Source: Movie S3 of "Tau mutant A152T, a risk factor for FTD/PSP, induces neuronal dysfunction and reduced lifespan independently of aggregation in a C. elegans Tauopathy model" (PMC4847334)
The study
The authors make C. elegans that express human tau (2N4R, the longest brain form) in all neurons from the snb-1 promoter, either wild-type or with the A152T mutation found in some patients with tau-related disease. Each version has a lower-expressing (lo) and a higher-expressing (hi) line, and the lines are compared for movement and nerve cell condition.

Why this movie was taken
It is an example of the thrashing assay for the lower-expressing A152T line (TauAT-lo), day-1 adults in M9 buffer. Companion movies show the other tau lines. In the assay, worms are put in 20 µl of M9 on a glass slide, left 1 min to settle, and body bends are counted for 30 s. The view is a single panel of transmitted light with several whole worms, seen as dark shapes; no fluorescent marker is shown. Many frames are repeats (about 253 of 719 are distinct). There is no printed clock or scale bar, and the frame interval is not stated. The curved boundary in view is not labelled.

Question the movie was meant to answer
How do day-1 adults of this line move in liquid, and how often do they bend their bodies?

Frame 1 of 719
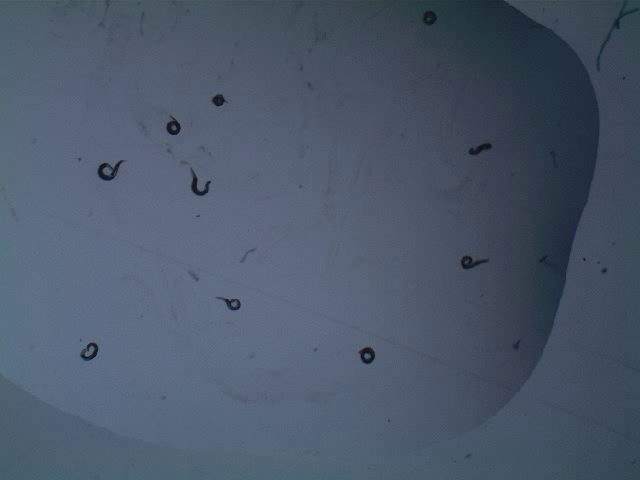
Ten adult *C. elegans* lie in what is probably the M9 drop, its edge forming the curved boundary, and their bodies are dark because they absorb and scatter transmitted light. In other work, healthy worms in liquid swim by throwing the body into shallow C-shaped bends that alternate between dorsal and ventral sides, nearly twice a second. Cholinergic motor neurons contract the muscle on one side while GABAergic motor neurons relax the other, and stretch feedback and interneurons help time the switch. Here the snb-1 promoter drives A152T tau in neurons, not in body-wall muscle, so the count of body bends tests whether the motor circuit can still produce this rhythm.

The worms already hold abnormal postures. Most are curled into closed rings or into loops with one end projecting, while one is hooked and another is short and S-shaped. A swimming worm passes through a C, but so many closed coils at one instant suggest that contraction on one side is not being properly opposed or ended, probably through faulty motor-neuron signalling. A single frame cannot separate a sustained coil from the extreme of a bend, or show whether the muscle itself is weak; whether these loops open and reverse will be telling.

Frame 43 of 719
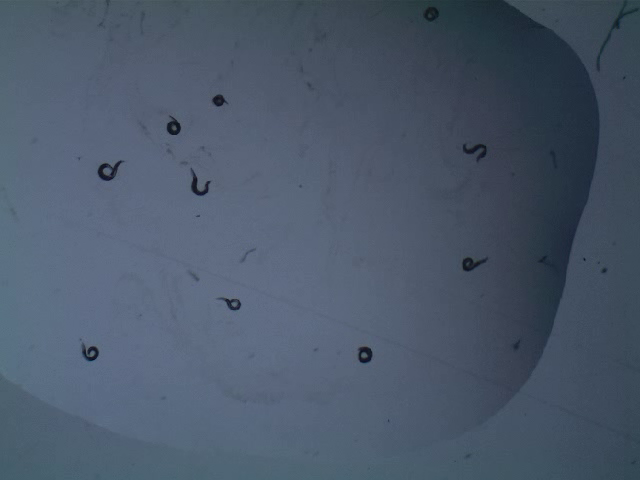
Most of these worms are locked in posture rather than swimming. The five nearest one another, comprising two tight rings, two loops with a free end and the hook, hold the same shape throughout, so their curls are sustained and not extremes of a passing bend. If the movie spans roughly the 30 s count, this interval is nearly 2 s, time for a healthy worm to make several bends.

The motor system is not silent everywhere. The short S-shaped worm spreads into a wider S partway through the interval, but most of this is probably its body rolling until its bends are seen face-on: its visible outline grows by about a quarter and its visible length more than doubles in about 0.4 s, which muscle could not do. The opposite curves it then shows mean that muscle on both sides is probably contracting, in different body regions. The worm nearest the drop's lower-left edge shifts its loop and frees one end, without reversing its curve. The remaining three only drift or turn slightly. Slow, partial movement without alternation fits a failing motor rhythm, probably neuronal, but weak muscle is not excluded.

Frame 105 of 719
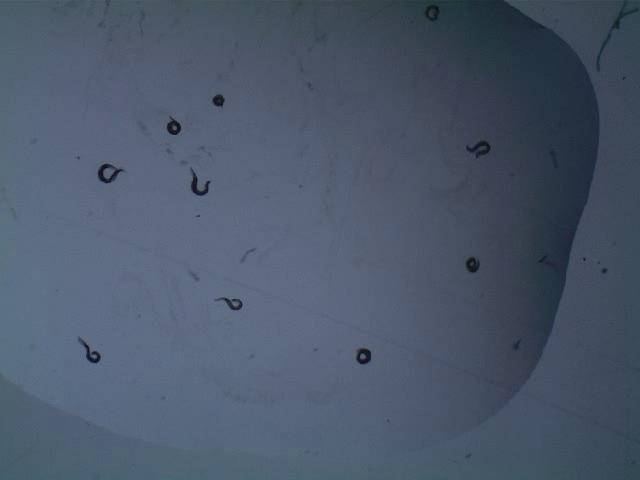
The worms still change posture by slowly tightening or loosening coils, not by swimming. The looped worm on the right gradually draws in its free end until it forms a closed ring, so its body-wall muscle can probably still shorten strongly on the inner side. The worm at the lower left does the opposite, extending and straightening its free end while the rest stays curled. This could be relaxation with elastic recoil of the cuticle, or weak contraction of the opposing muscle. Because neighbours in the same drop change in opposite directions, the movements are probably self-generated rather than pushed by flow.

The ring at the top edge opens slightly, and the S-shaped worm reshapes its curves but keeps an S. The hook and the ring nearest it barely change. No worm completes a clear bend to the opposite side in what would be about 2.6 s of a 30 s recording. Active but non-alternating muscle favours faulty motor patterning over complete paralysis, though reduced muscle strength remains possible.

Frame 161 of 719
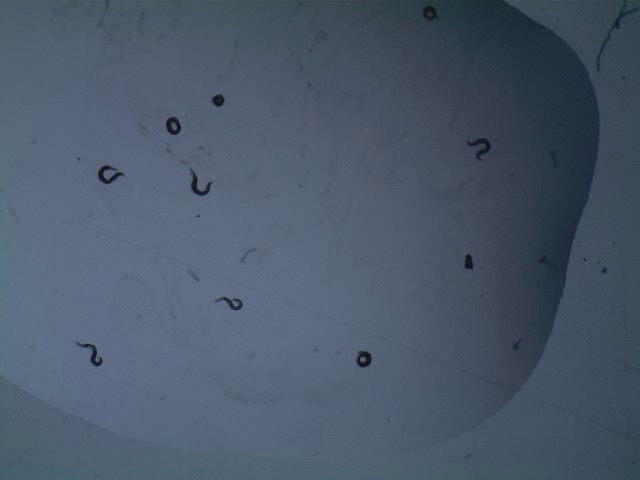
The coils are held by muscle tone that can ease, since several worms now loosen without swimming. The lower-left worm opens its remaining coil gradually into an S with opposite curves along its body, so relaxation of the coiled side is probably joined by some contraction of the other. The ring beside the hooked worm stays tight for most of the interval, then quickly widens into an oval, and the neighbouring loop parts slightly where its ends met. My earlier description of these worms as locked was therefore too strong: their curls are long-lasting but reversible.

The right-hand ring abruptly becomes a short, dense bar, most likely because the coiled worm tips edge-on, so this is not shortening or a body bend. The S-shaped worm opens its arch but keeps its pattern of curves. Over roughly 2.3 s, if the recording lasts 30 s, no worm swings into a full opposite bend. Slow release without rhythmic alternation still suggests poor motor-neuron coordination, though muscle weakness could contribute.

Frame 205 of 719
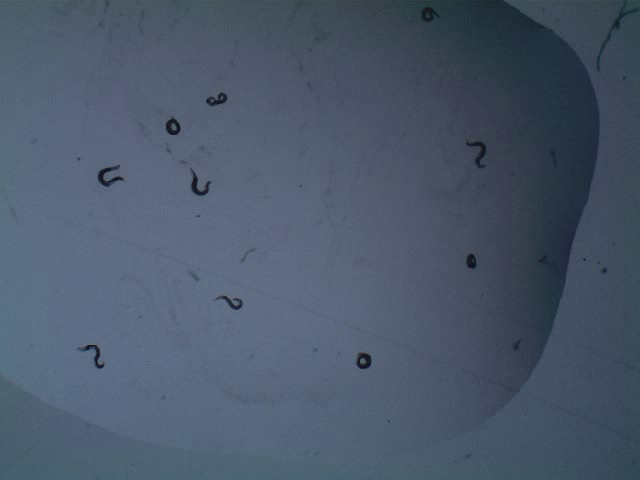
The worms can release a tight coil but still do not turn that release into a swimming stroke. The most compact ring, which holds its shape for the first half of the interval, then unrolls fairly quickly into a double loop with both ends curled. Its body-wall muscle is therefore neither stiff nor paralysed; different body regions are probably contracting separately, though overlap hides whether the two curls bend toward the same side. The neighbouring loop parts more gradually into an open C, and the S-shaped worm above the dense bar, near the drop's right edge, loosens its arch into a more extended S.

The dense bar gradually shows a central opening again, supporting the view that it was a coil tipped edge-on. The hook, the lower ring and the looped worm between them hardly change. Over about 1.8 s, if the movie lasts 30 s, no worm makes a full opposite bend. Uncoiling at different times in different worms fits poorly coordinated motor output, probably neuronal, but cannot exclude weak muscle.

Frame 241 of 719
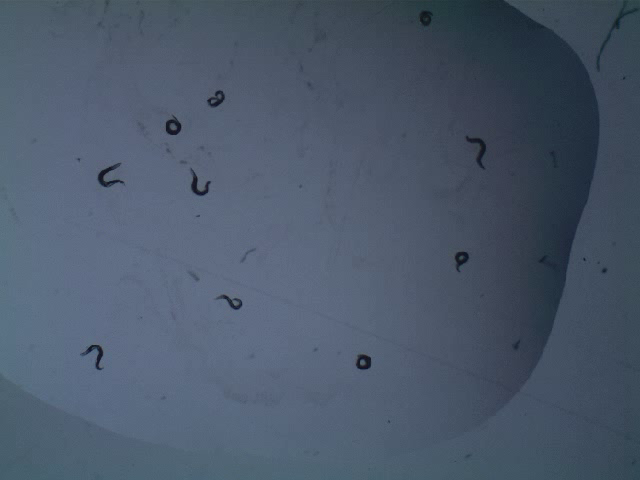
The worms are releasing bend locally, at one end of the body, while the rest keeps its curvature. The right-hand coil first turns face-on and shows a full ring again, confirming that it had tipped edge-on rather than shortened. Only then does a thin, tapered end, probably the tail, slip out and lengthen while the remaining body stays looped. The worm above it and the one at the lower left each gradually straighten one end but keep the main bend.

Different motor neurons along the nerve cord drive successive stretches of muscle, so tone is probably falling in one region without a coordinated wave following. Passive recoil of the cuticle could also straighten an end. The top worm does the reverse, tucking its free end into the ring, and the double loop partly closes up. The hook and the lower ring barely change. In about 1.5 s, if the movie lasts 30 s, none completes a swimming bend, though weak muscle remains possible.

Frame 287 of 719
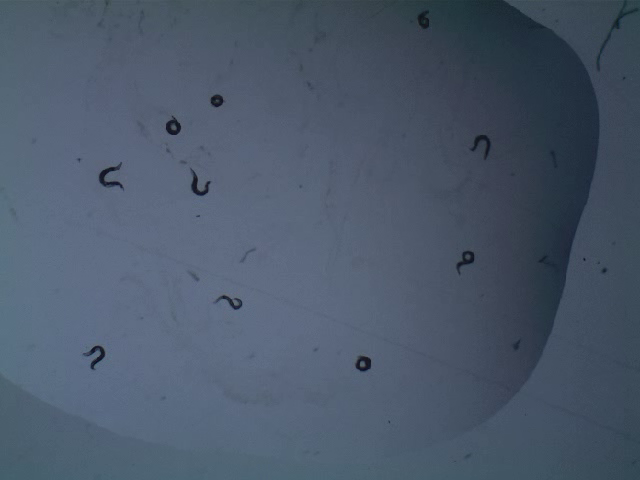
The worms can re-contract after letting go, and one has passed its main bend to the other side of its body, though far too slowly for swimming. The lower-left worm's arch lies on the opposite side from the coil it began with, and it now makes up most of this worm's bending, while the rest of that coil fades at the other end. The new bend has spread along the body for about 8 s, if the movie lasts 30 s, where a healthy stroke takes a fraction of a second. Recoil alone would only straighten the body, so opposing muscle probably drove the arch.

The double-looped worm, which unrolled earlier from a compact ring, closes into a small ring again in the first third of the interval and then holds it. Its muscle can therefore still contract quickly and strongly, which weakens simple muscle weakness as the main explanation, although overlap hides whether it recoiled toward the same side. The worm above the right-hand coil deepens its arch more gradually while its lower body straightens.

The right-hand coil extends its free end further while the loop stays closed, and the top ring frees one end. The hook and lower ring barely change. Motor neurons probably still drive muscle on both sides, but inhibition or timing between sides may be failing.

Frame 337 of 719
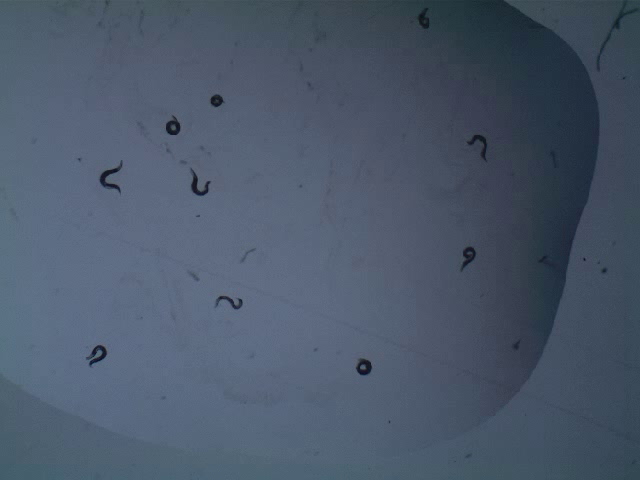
The clearest event is one worm bending and letting go on a single side, half of a swimming stroke. The arched worm above the right-hand coil draws its ends together over the first half of the interval, holds a nearly closed loop briefly, then springs open faster than it closed. Its motor neurons can therefore probably start and end a strong contraction. The quick opening may be elastic recoil helped by opposing muscle, since its ends now flare outward, but the main bend never crosses to the other side.

The looped worm between the hook and the lower ring, still until now, opens its closed curl as the curl shrinks toward one end, while the opposite curve spreads from the other end past mid-body. Muscle on both sides is therefore probably active, with the border between the two bends creeping along the body.

The lower-left worm also deepens its arch, slowly. The right-hand coil briefly loses its central opening and regains it, probably by tilting, as its free end straightens. The hook and the tight rings barely change. If the movie lasts 30 s, this is about 2.1 s without a full alternation, so slow or failed switching between sides remains more likely than simple weakness, though this assay cannot locate the neuronal fault.

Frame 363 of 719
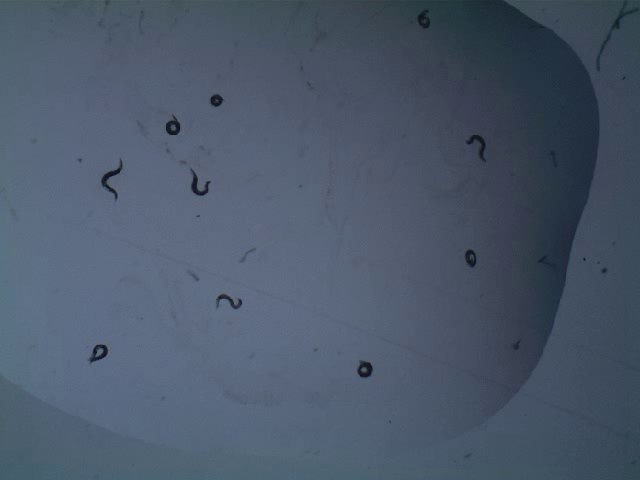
The worms are tightening the bends they already have, rather than switching to the other side. The right-hand coil draws its extended end back in during the second half of the interval and becomes a closed oval, though tilting may add to its narrowness. This worm also closed into a ring earlier and then let one end out, so its motor neurons can probably repeat contraction and release, but on the same side and over many seconds instead of fractions of a second. The lower-left worm likewise brings its two ends together, gradually completing the bend it had been deepening on its newly adopted side.

The C-shaped worm beside the hook does the opposite, swinging one end outward so that its main bend becomes shallower without reversing. Relaxation or cuticle recoil could account for this. The hook and tight rings barely change. In about 1.1 s, if the movie lasts 30 s, repeated one-sided closing fits motor output that stays on one side for seconds at a time, probably through poor inhibition or switching, though the assay cannot show which.

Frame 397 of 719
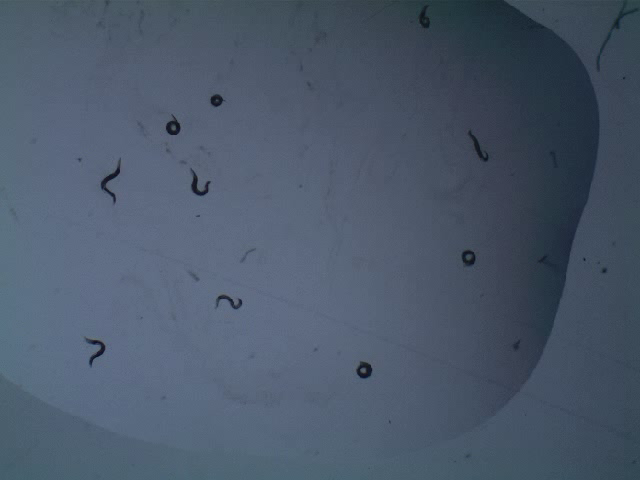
Two worms now let go of deep bends, and one of them begins to bend to the other side. The arched worm near the drop's right edge, above the right-hand coil, keeps its arch for over half the interval, then straightens quickly. By the end its lower end is hooked toward the opposite side from the old arch. Recoil could straighten the body, but such a sharp counter-curve probably needs active contraction of the opposing muscle, although partial rolling could exaggerate it. A full roll is unlikely, because the upper body keeps a shallow remnant of the old arch. At least this worm can probably drive both sides, but its whole body does not reverse together.

The lower-left worm promptly reopens its closed loop, fastest at first, but its main bend stays on the same side. The right-hand coil narrows and then looks round again, so its oval shape was largely tilt. The other worms barely change. If the movie lasts 30 s, these are isolated movements over about 1.4 s, fitting a motor circuit that can still produce parts of a stroke but does not repeat or coordinate them.

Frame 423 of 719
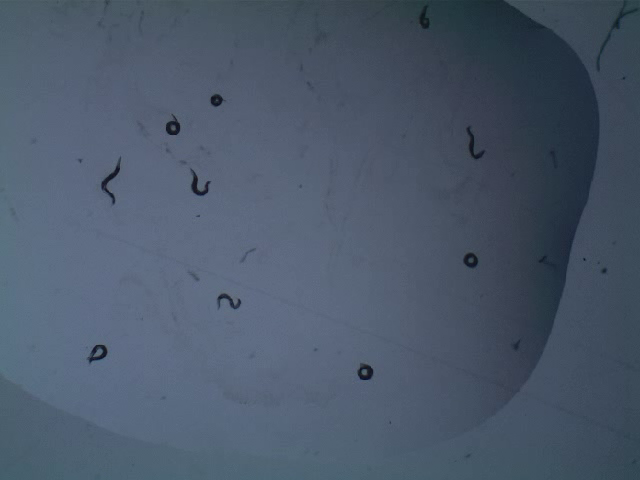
The lower-left worm repeats its bend, but on the same side. Having just reopened, it draws its ends together over the first half of the interval, then holds the closed loop. Its motor neurons can therefore probably drive contraction, release and contraction again, with closures about 2 s apart if the movie lasts 30 s. This corrects my last note, which said parts of a stroke are not repeated. What is missing is the bend to the opposite side, so the worm may return by relaxation and cuticle recoil between one-sided contractions, perhaps because the opposing motor neurons are too weakly recruited.

The worm near the drop's right edge keeps its counter-curve, which opens from a small terminal hook into a broader bend along its lower body. This supports real activity of the opposing muscle there, although rolling could contribute, and still no whole-body stroke follows. The other worms largely hold their postures, so activity differs greatly between individuals.

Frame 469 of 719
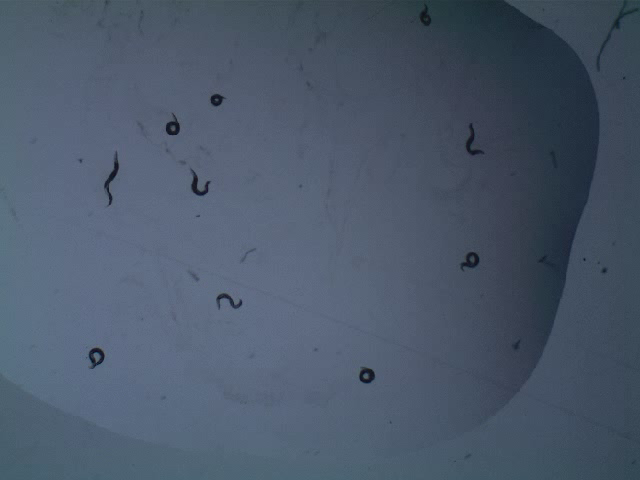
The lower-left worm's motor circuit runs another one-sided cycle. It holds its closed loop for the first third of the interval, springs open into a C within about 0.3 s (if the movie lasts 30 s), then takes just under 1 s to draw its ends together again. Fast opening and slower closing fit abrupt loss of muscle tone plus cuticle recoil, followed by renewed contraction. Its tip flares outward, so opposing muscle may act there, but the main bend never reverses. Excitation therefore recurs, while the switch to the other side does not follow.

The worm beside the hooked one straightens the old bend in its middle while the regions on either side hold shallow opposite curves, leaving a faint S. Tone is probably fading in the middle, but the outer curves need some opposing contraction. The worm near the drop's right edge keeps its counter-curve, which creeps slightly further from its lower end toward mid-body.

The right-hand coil stays closed at first, then lets one end out, which hooks outward while the loop remains. This looks like local release, perhaps with contraction on the outer side, unless rolling exaggerates the hook. The others hardly move, so no worm yet shows a regular swimming rhythm.

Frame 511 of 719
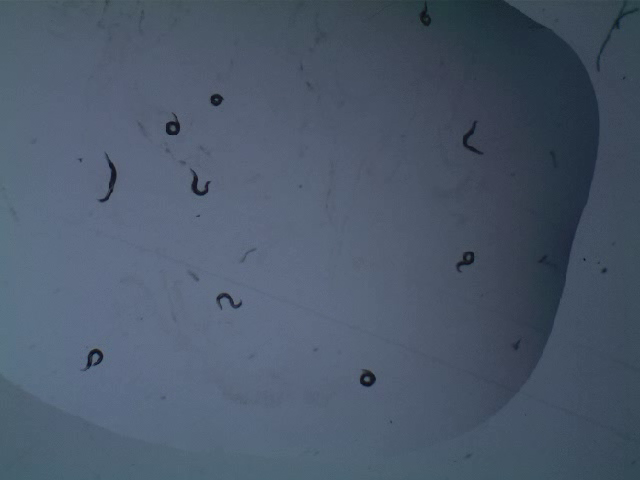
Two worms now move a bend toward the other side, though far too slowly for swimming. In the worm near the drop's right edge the counter-curve travels: it leaves the lower end, which straightens, and by the end of the interval it is centred close to mid-body, while the upper body still holds a little of the old arch. If the movie lasts 30 s, the bend took about 5 s to cover roughly a third of the body, against a fraction of a second in healthy worms. Motor neurons along the nerve cord can therefore probably still hand a bend from one region to the next, but with long delays.

The worm beside the hooked one changes gradually from a shallow S into a C as its lower body reverses its curve. Recoil alone would only straighten that region, so opposing muscle has probably contracted. Rolling is an unlikely explanation, because the ends keep their curve while the region between them changes. Its motor circuit can therefore probably recruit both sides; what fails is prompt, repeated switching.

The lower-left worm opens its loop slightly and flares its tip without reversing its main bend. The tight rings and hook barely change.

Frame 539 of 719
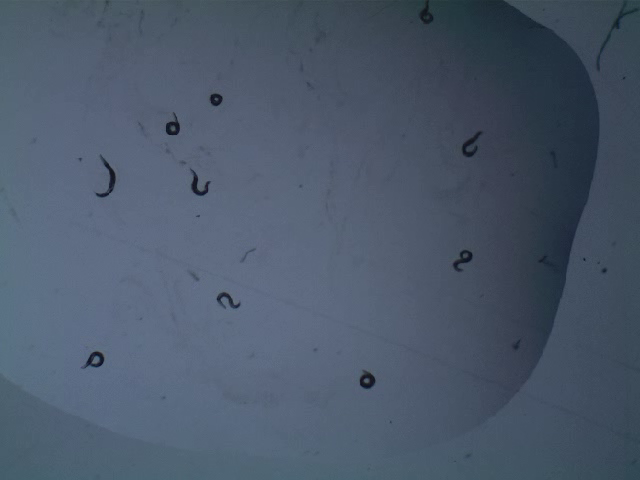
Two worms strengthen the bend they had just switched to, so the opposing muscle is now driven over much of the body. The worm near the drop's right edge curls its lower half inward into a deep hook, mostly in the first half of the interval, then tightens only a little more. Recoil would straighten it, so this supports active contraction opposite its old arch. The worm beside the hooked one deepens its C more gradually on its new side, and the last of its old bend disappears. Tightening alone could not exclude rolling, but a full roll should have flipped the whole outline at once, and both worms reversed region by region.

Both worms can therefore probably recruit both sides, but in about 1.2 s, if the movie lasts 30 s, neither swings back, whereas a healthy worm would usually have made about two bends. The circuit seems slow to end a bend, perhaps through weak inhibition or stretch feedback.

The lower-left worm slowly closes its loop again on its usual side, and the right-hand coil lets out more of its hooked end. The tight rings and hook hardly change.

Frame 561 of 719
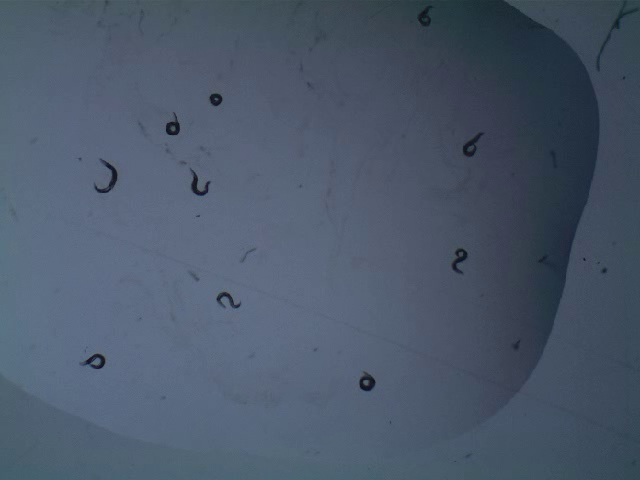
Two worms carry on contracting the side they recently switched to, still without swinging back. The worm near the drop's right edge draws its hook inward steadily until the end meets its body about two-thirds of the way through the interval, while its other end stays extended. The worm beside the hooked one steadily deepens its C. Sustained excitation of the new side probably drives both; if the movie lasts 30 s, this adds about 0.9 s to bends that a healthy circuit would have ended within a fraction of a second. The fault therefore seems to lie in ending a bend as much as in starting one.

The right-hand coil narrows to a bar and then widens again, most likely by tilting edge-on, so this does not count as a body bend. Its outward-hooked end is still there when the loop reappears, which supports a real counter-curve. The top ring bends its free end to one side, the lower-left worm holds its closed loop, and the tight rings and hook barely change.

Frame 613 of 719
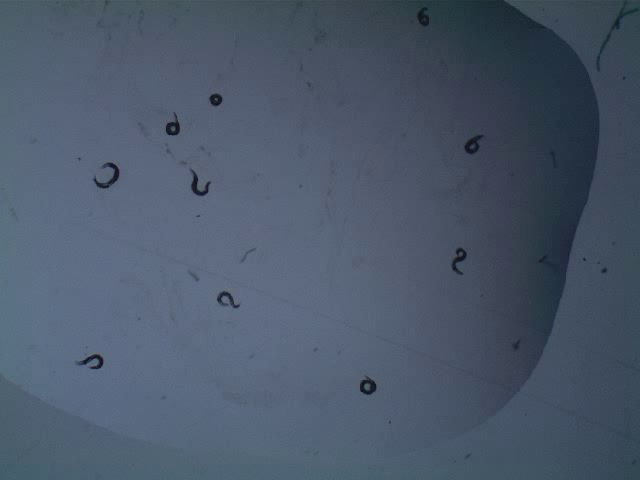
The worm beside the hooked one turns its newly gained bend into a near-complete ring, so a worm that can switch sides now risks getting stuck on the new one. It draws its two ends together mostly in the first half of the interval, then nearly holds, as if excitation reached a plateau without triggering the return stroke. If the movie lasts 30 s, this adds about 2.2 s in which a healthy worm would probably make around four bends. Coiling is therefore not confined to one original side of this worm.

The looped worm between the hook and the lower ring now curls in the end opposite to its original loop, and toward the other side. That first loop has shrunk to a small hook at its far end, so this worm too has moved its main bend along the body and across sides, over more than 10 s. Slow handover of contraction, not loss of it, probably explains this.

The lower-left worm opens its loop again, gradually this time and without reversing, so muscle tone probably fades slowly instead of ending abruptly as it did before. The worm near the drop's right edge keeps its loop, and the right-hand coil mainly tilts and recovers. The tight rings and hook hardly change.

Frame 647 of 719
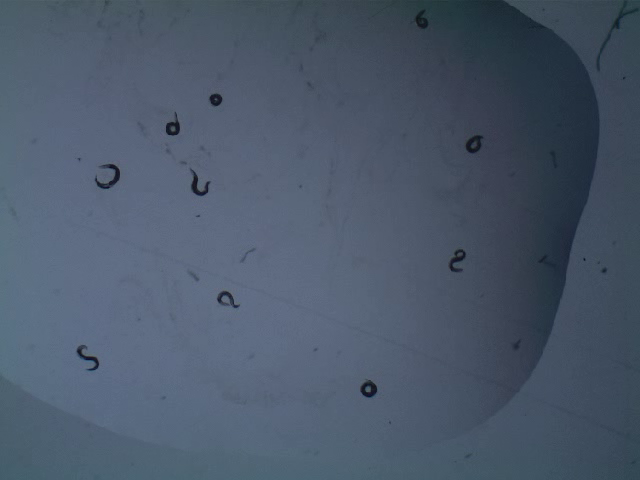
The lower-left worm now drives opposing muscle from one end of its body, turning its one-sided bend into an S. Its free tip first hooks outward, then the counter-curve spreads from the tip over nearly half the body, while the old bend withdraws toward the other end. Recoil alone would not create this reverse curve, so both sides are probably active at once in different body regions. This worm's bend therefore travels along it, but over more than a second and without starting the next stroke, where a healthy bend would have crossed the whole body. The change eases toward the end of the interval.

The right-hand coil likewise curls its hooked end further, the worm near the drop's right edge draws in its extended end, and the worm beside the hooked one lets one end of its near-ring straighten. The hook and tight rings barely change. In about 1.4 s, if the movie lasts 30 s, these slow local bends still form no swimming rhythm, consistent with slow and poorly coordinated motor output along the body, although tilting could exaggerate some curves.

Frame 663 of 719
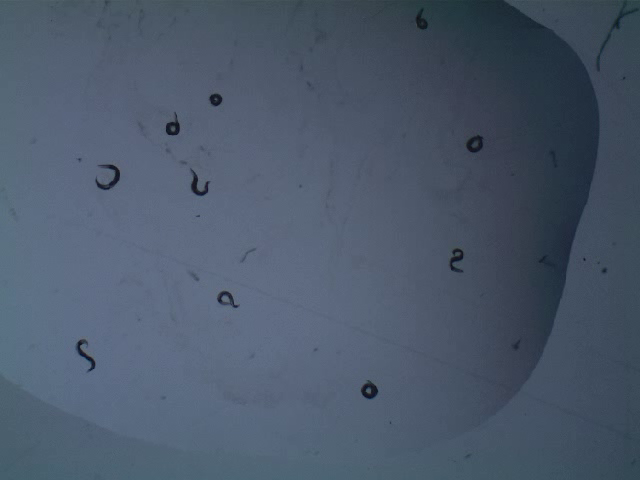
The lower-left worm's two opposite bends keep shifting along its body, but only slightly. The bend nearest the drop's edge opens steadily over most of the interval and withdraws toward its end, while the hook at the other end persists. Muscle tone is therefore probably falling in one region while contraction is held in another. Cuticle recoil could do the straightening, and some rolling could add to it, so this is not yet evidence of a return stroke.

The worm near the drop's right edge draws in almost the last of its protruding end and becomes a nearly closed ring, so it is still contracting on its new side. The right-hand coil, now S-shaped, opens its closed loop a little and otherwise keeps its bends, another local release, though tilting may explain part of it. The remaining worms hold nearly the same shapes.

If the movie lasts 30 s, this is only about 0.7 s, time for roughly one healthy bend, so the stillness of any single worm means little here. Uneven release without a following stroke still fits poor coordination along the motor circuit.

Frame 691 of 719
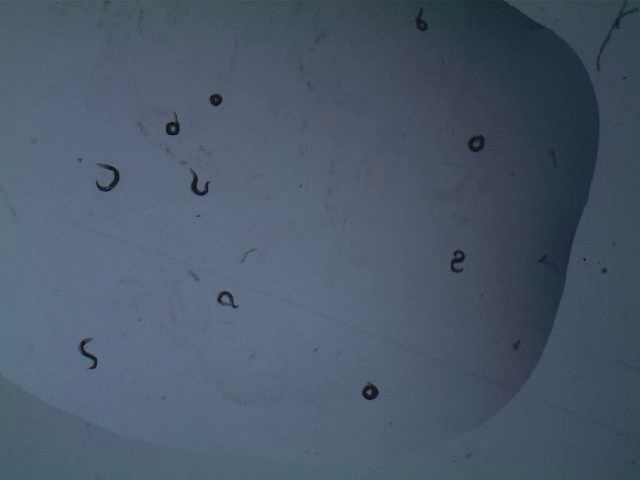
The right-hand coil, now S-shaped, contracts locally again, curling in its lower end so that both its ends are tucked in and its S is more compact. This end also drew in and released earlier, so motor neurons there can probably repeat excitation and release. The rest of the body keeps its pattern of bends, however, and no wave carries the contraction along it.

The lower-left worm slowly opens the hook at the end away from the drop's edge, while the bend at its other end becomes slightly rounder. Tone is probably fading in the hook, with some renewed contraction in the other region, although a small roll could produce part of both changes.

The other worms essentially hold their postures; the slightly wider centre of the lower ring may be only tilt. In about 1.2 s, if the movie lasts 30 s, a healthy worm would make about two bends, but none here makes a full alternation. Local activity without propagation in this interval still points to poor timing between body regions more than paralysis.

